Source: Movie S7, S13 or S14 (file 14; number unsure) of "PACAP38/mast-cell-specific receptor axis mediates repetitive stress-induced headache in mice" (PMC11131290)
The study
The authors use repeated restraint stress, or injection of the peptide PACAP38 into the dura, as mouse headache models. They test the role of the mast-cell receptor MrgprB2, comparing wild-type with MrgprB2-deficient male mice.

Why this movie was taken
It shows the exposed, intact trigeminal ganglion of a living, anaesthetised Pirt-GCaMP3 mouse. Nearly all primary sensory neurons express GCaMP3 (green, brighter when calcium rises). A 0.4 g von Frey filament is pressed on the facial skin of the ophthalmic (V1) region for one imaging cycle, after four baseline cycles. All three candidate movies use this stimulus in wild-type mice; they differ in group: unstressed control (S7), vehicle dural injection (S13) or PACAP38 dural injection (S14). Single panel, 5x objective, 512 x 512 pixels, 15 frames; methods give about 4.5 to 8.8 s per frame. No clock or scale bar visible in the frames supplied.

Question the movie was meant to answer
Do ganglion neurons change their calcium signal around the filament stimulus, and if so how many, which sizes, where and when?

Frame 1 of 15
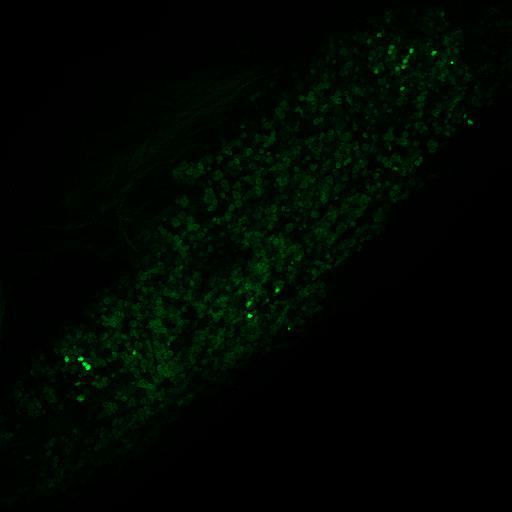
The trigeminal ganglion holds the cell bodies of the sensory neurons that serve the face and dura. Each neuron has one axon that splits, with one branch running to skin or meninges and the other to the brainstem. Pressing V1 skin should open mechanically gated channels in the endings. The resulting spikes can invade the soma and open voltage-gated calcium channels, and GCaMP3 reports the calcium that enters. The filament therefore probes which neurons are recruited by touch, with cell size as a rough guide to fibre class.

At this first baseline cycle the ganglion is mostly quiet. Hundreds of packed somata show only dim resting GCaMP3 signal, many as rings, probably because the indicator is largely excluded from the nucleus. Faint strands along one flank are probably axon bundles, where there is little cytoplasm to fill with reporter.

About fifteen to twenty mostly small neurons are already bright, gathered near the two ends of the ganglion with a few between. No filament should be on the skin yet, so they may be firing spontaneously, but strong reporter expression or calcium overload in injured cells would look the same. Whether they fluctuate over the next cycles will help separate these.

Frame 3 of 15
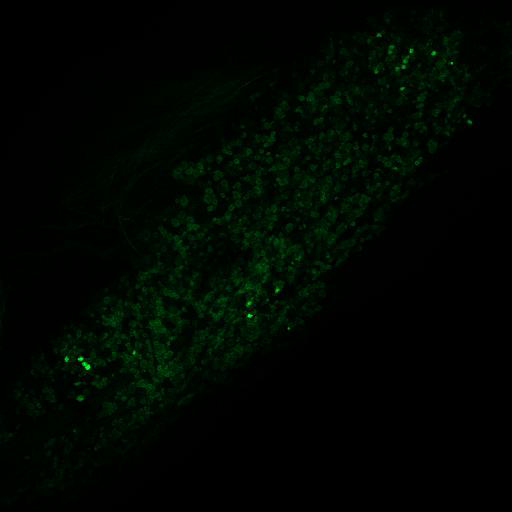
The ganglion stays at rest through the third baseline cycle: no dim neuron shows a new GCaMP3 rise, and the packed somata keep their resting signal, so touch has a quiet background to act on.

The already bright neurons do not all behave alike. Those in the compact cluster at one end and in the middle hold nearly constant levels across the three cycles, roughly 9 to 18 s. Isolated bursts would probably have made some of them fade or flash, since calcium is usually cleared from sensory somata within seconds. Steadily high calcium, as in injured cells, or strong reporter expression fits these better, although tonic firing could also hold a plateau and short bursts between samples could be missed.

In the looser bright group at the opposite end, a few neurons at the outer margin lose up to about 30% of their signal. Calcium recovery in cells disturbed by the exposure is possible. The tissue at that margin also dims and creeps slightly, so a tilt out of focus is at least as likely.

A later jump in a dim neuron should therefore be easy to recognise, with more caution at that margin.

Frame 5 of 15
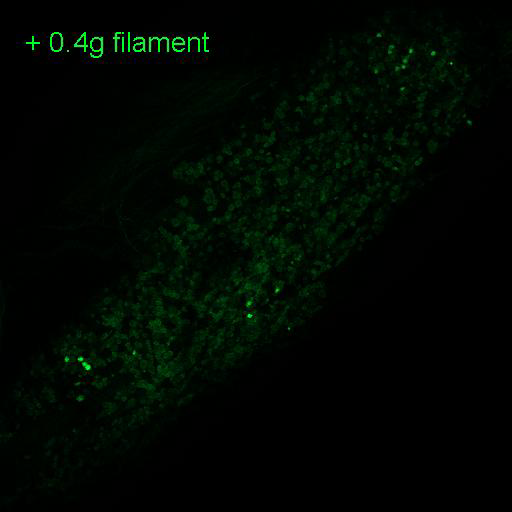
As the filament is marked on the V1 skin, one small neuron near the middle of the ganglion raises its GCaMP3 signal to about 1.7 times its baseline level, while its neighbours stay at rest. It had been steady for all four baseline cycles, so a calcium rise is likelier than a focus shift. It may be a touch-driven afferent, but a single small rise could equally be a spontaneous burst that happens to fall in this cycle.

The rest of the ganglion shows no clear response, and there is no shared change in resting signal. Sparse recruitment is expected: a filament tip covers a tiny skin patch, so few of these hundreds of neurons have endings beneath it. In the dorsal root ganglion of anaesthetised mice, a 0.6 g filament on the paw drove only about 1% of imaged neurons (PMC11058805). Rapidly adapting touch fibres may also fire only a few spikes, which GCaMP3 reports poorly, and a soma scanned before contact would appear only in the next cycle.

The bright neurons of the compact cluster and the middle stay lit as before, so their high signal predates touch and should not be counted as recruitment.

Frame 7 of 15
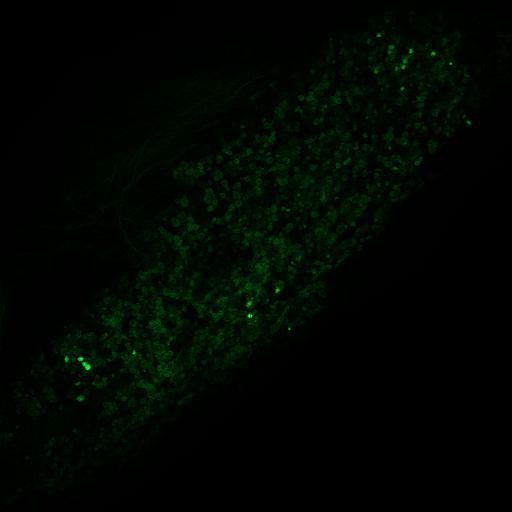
A second small neuron answers in the other labelled touch cycle. At frame 6 a dim soma near the edge facing the axon strands nearly doubles its GCaMP3 signal, then is back at rest at frame 7, when the label is gone. Its immediate neighbours do not change, so this is probably a brief calcium transient. Its timing makes it the best candidate so far for a touch-evoked response, although one cell in one frame cannot be separated from chance firing.

The mid-ganglion neuron that rose at frame 5 returns to baseline at frame 6 and rises again to the same modest level at frame 7, after release. A neuron that simply followed contact should have stayed active through both labelled cycles and then stopped. Intermittent bursting, or afterdischarge following touch, fits it better.

The resting somata and axon strands do not brighten together when the label goes, so touch set off no ganglion-wide change. At most one or two visible neurons were recruited, which would fit unsensitised afferents under anaesthesia. Sparse recruitment in one animal cannot identify the group, and rises of half the resting level or less, deeper cells and weakly firing cells could be missed.

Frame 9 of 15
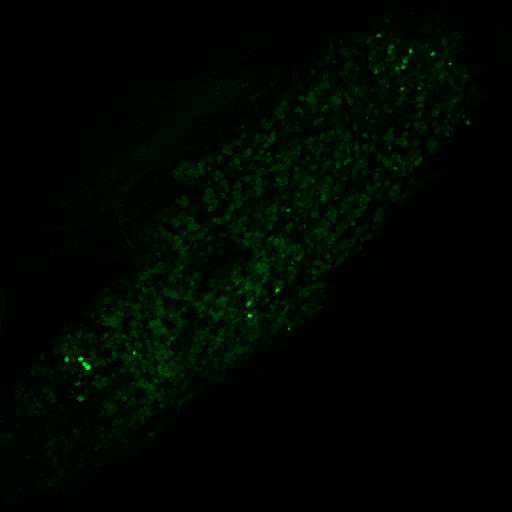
Single neurons become more active after the touch has ended. At frame 8 a previously dim small soma in the looser bright group at one end, beside a persistently bright cell, reaches about 2.5 times its resting GCaMP3 signal and is still raised, but declining, at frame 9. At frame 9 the mid-ganglion neuron that had risen at frames 5 and 7 fires up again, more strongly than before, at about 2.4 times rest. A faint soma on the ganglion's outer edge, nearer the compact cluster, also brightens over frames 8 and 9. Neighbours do not brighten with them, so a focus shift is an unlikely cause.

The frame-8 rise comes two cycles after the last labelled frame, roughly 9 to 18 s, far longer than conduction from the face, even along slow C fibres. Spontaneous firing is probably the simplest explanation. The mid-ganglion neuron now shows its third separate rise, which fits repeated bursting. Its first rise fell in a touch cycle, so delayed afterdischarge, or chemical signalling within the ganglion, remains possible but untested here. The two clearest cells are small, which hints at C or Aδ neurons.

The bright neurons of the compact cluster and the middle remain steady.

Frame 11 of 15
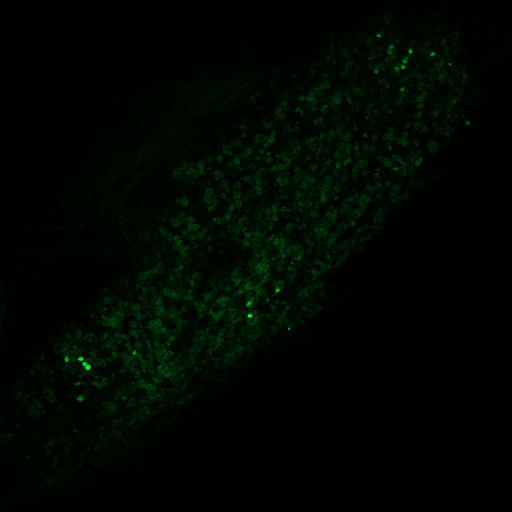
The rises seen so far end as brief transients, and new neurons take their turn. The small neuron at the end of the ganglion that lit up at frame 8 is back at rest at frames 10 and 11, so its calcium was cleared within two to three cycles, as after a short burst. The mid-ganglion neuron that peaked at frame 9 is still partly raised at frame 10 and near rest at frame 11.

At frame 10 a larger, ring-shaped soma in the middle jumps to nearly three times its resting GCaMP3 signal, the strongest rise yet, and a small soma near the ganglion edge doubles. Another edge soma, nearer the compact cluster, brightens more faintly. All three return to rest by frame 11. The ring shape shows calcium rising in cytoplasm around a nucleus that holds little indicator, as expected of a healthy active neuron. Its larger diameter suggests that the active cells are not all of one fibre class.

These three share a cycle but lie far apart, with quiet neurons between them, so neighbour-to-neighbour spread is unlikely. They come four cycles after the last labelled frame, roughly 18 to 35 s, which argues against a direct touch response and favours short spontaneous bursts, although one frame each is thin evidence.

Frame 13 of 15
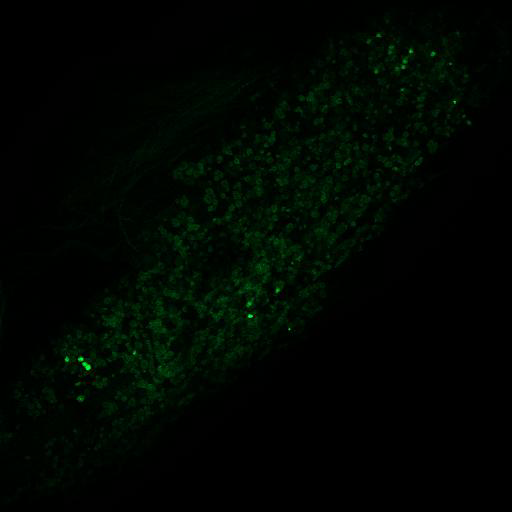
Activity continues in single neurons at the looser bright end of the ganglion. The small neuron that flashed at frames 8 and 9 rises again at frame 12, to nearly twice its resting level, and is quiet at frame 13. It is therefore a second cell that fires in repeated bursts, which is hard to explain as one response to one touch.

At frame 13 another small neuron, near the margin at this same end, doubles its GCaMP3 signal after resting through frames 11 and 12. Nearby somata barely change, so a calcium rise is likelier than a focus shift. This margin has been creeping and begins to move back at this point, however, so some caution is due. A third small soma toward the tip starts to brighten at frame 13.

The frame-13 flash comes seven cycles after the last labelled frame, roughly 30 to 60 s, so a direct response to touch is unlikely. Occasional spontaneous firing is the simplest reading and now explains both the repeats and the scatter. The rest of the ganglion remains quiet, with no sign of activity spreading between neighbouring neurons.

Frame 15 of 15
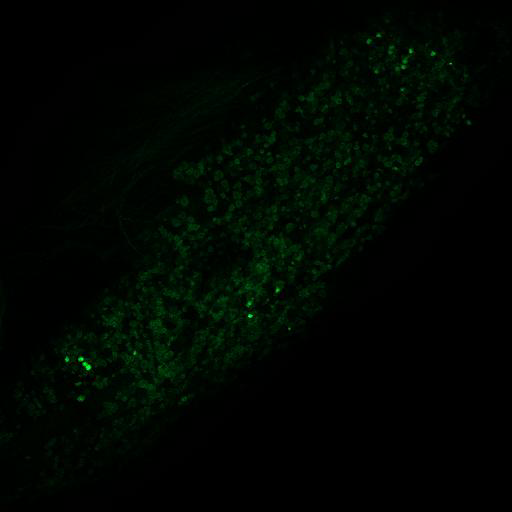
Scattered single neurons keep changing their calcium to the end of the recording, with no shared wave. The small neuron that stood out at frame 13 is back at rest by frame 14, as after a brief burst. The mid-ganglion neuron that had risen at frames 5, 7 and 9 flares again at frame 14 and is quiet at frame 15, so it has burst intermittently from the touch cycle to nearly the end.

Toward the tip of the looser bright end, the soma that began to brighten at frame 13 reaches nearly three times its recent level at frame 14 and holds at frame 15. That suggests repeated firing or slow calcium clearance, but the recording stops before it can decay. A tiny spot at that margin also brightens. It was already bright at the start and had faded, and the tissue there is shifting back, so returning focus is a likely cause. A soma on the long edge rises nearly threefold at frame 15 alone.

Overall, touch recruited no synchronous population. One or two small rises fell within the touch cycles, and more came later, singly and in some cells repeatedly. Sparse background activity is the simplest explanation. It would suit a control or vehicle ganglion but does not identify the group.

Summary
Trigeminal ganglion neurons carry signals from face and dura to the brainstem. Spikes from skin endings can let calcium into the soma, which GCaMP3 reports. Through baseline (frames 1–4) most somata stayed dim and no dim neuron clearly flashed, while about twenty mostly small neurons were already bright. Those in a compact cluster at one end and in the middle stayed steady throughout. Several at the margin of the opposite end faded, where slow tissue creep makes focus a likely cause.

In the labelled touch cycles two small neurons rose: one mid-ganglion at frame 5, to about 1.7 times rest, and one near the axon-facing edge at frame 6, to nearly twice rest and back by frame 7. The mid-ganglion neuron rose again at frames 7, 9–10 and 14. Another small neuron flashed at frames 8–9 and again at frame 12. Others rose at frames 10, 13, 14 and 15. Most rises lasted one or two cycles, without a shared wave.

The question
Yes, but sparsely and with little locking to touch. About eight neurons clearly changed, plus two fainter edge cells, out of hundreds. Two of the eight first rose during the labelled touch (frames 5 and 6); the other six first rose later, at frames 8–15. Most were small; one at frame 10 was larger and ring-shaped. They lay along the middle, the edges and the looser bright end, and none was in the compact bright cluster. Frame 6 against frames 5 and 7, and frame 10 against 9 and 11, show the clearest examples. At most one or two are candidates for touch responses, which is compatible with the roughly 1% of dorsal root ganglion neurons driven by a 0.6 g filament in anaesthetised mice (PMC11058805). Recurrence, delay and scatter favour spontaneous activity. A second filament recording from the same study also shows single-cell flashes, one of them before touch. Without repeated trials, a scale, V1 boundaries or known groups, counts and sizes are approximate and the group is unidentified.

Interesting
1. Persistently bright small neurons appear filled, whereas many resting somata and the active cell at frame 10 are rings. In injured brain-slice neurons, calcium overload is linked to GCaMP entering the nucleus, and filled cells do not join evoked activity (PMC11232372). Overloaded or unhealthy cells could explain the steady ones here; tonic firing or strong expression could look similar. Confidence is high for persistence in the cluster and middle, low for cause. Test with higher magnification, a calcium-independent reporter, an injury marker such as ATF3, and local lidocaine.

2. Clear flashes of dim neurons appear only from the touch cycle onward, and one neuron bursts intermittently from frame 5 to frame 14. Touch could start an afterdischarge, but a slow background rate sampled over four baseline cycles could do the same, and flashes precede touch in another recording. Confidence in a link to touch is low. Test with longer baselines, sham trials, repeated stimuli and faster imaging.

3. Neurons rose without clear co-activation of neighbours; even the three at frame 10 lay far apart. Other work describes augmented intercellular communication in sensory ganglia after nerve injury or inflammation (PMC8909456); its apparent absence could mean weak coupling here. Confidence is moderate for the pattern, low for the mechanism. Test by measuring neighbour correlations across groups, with and without a gap-junction blocker.

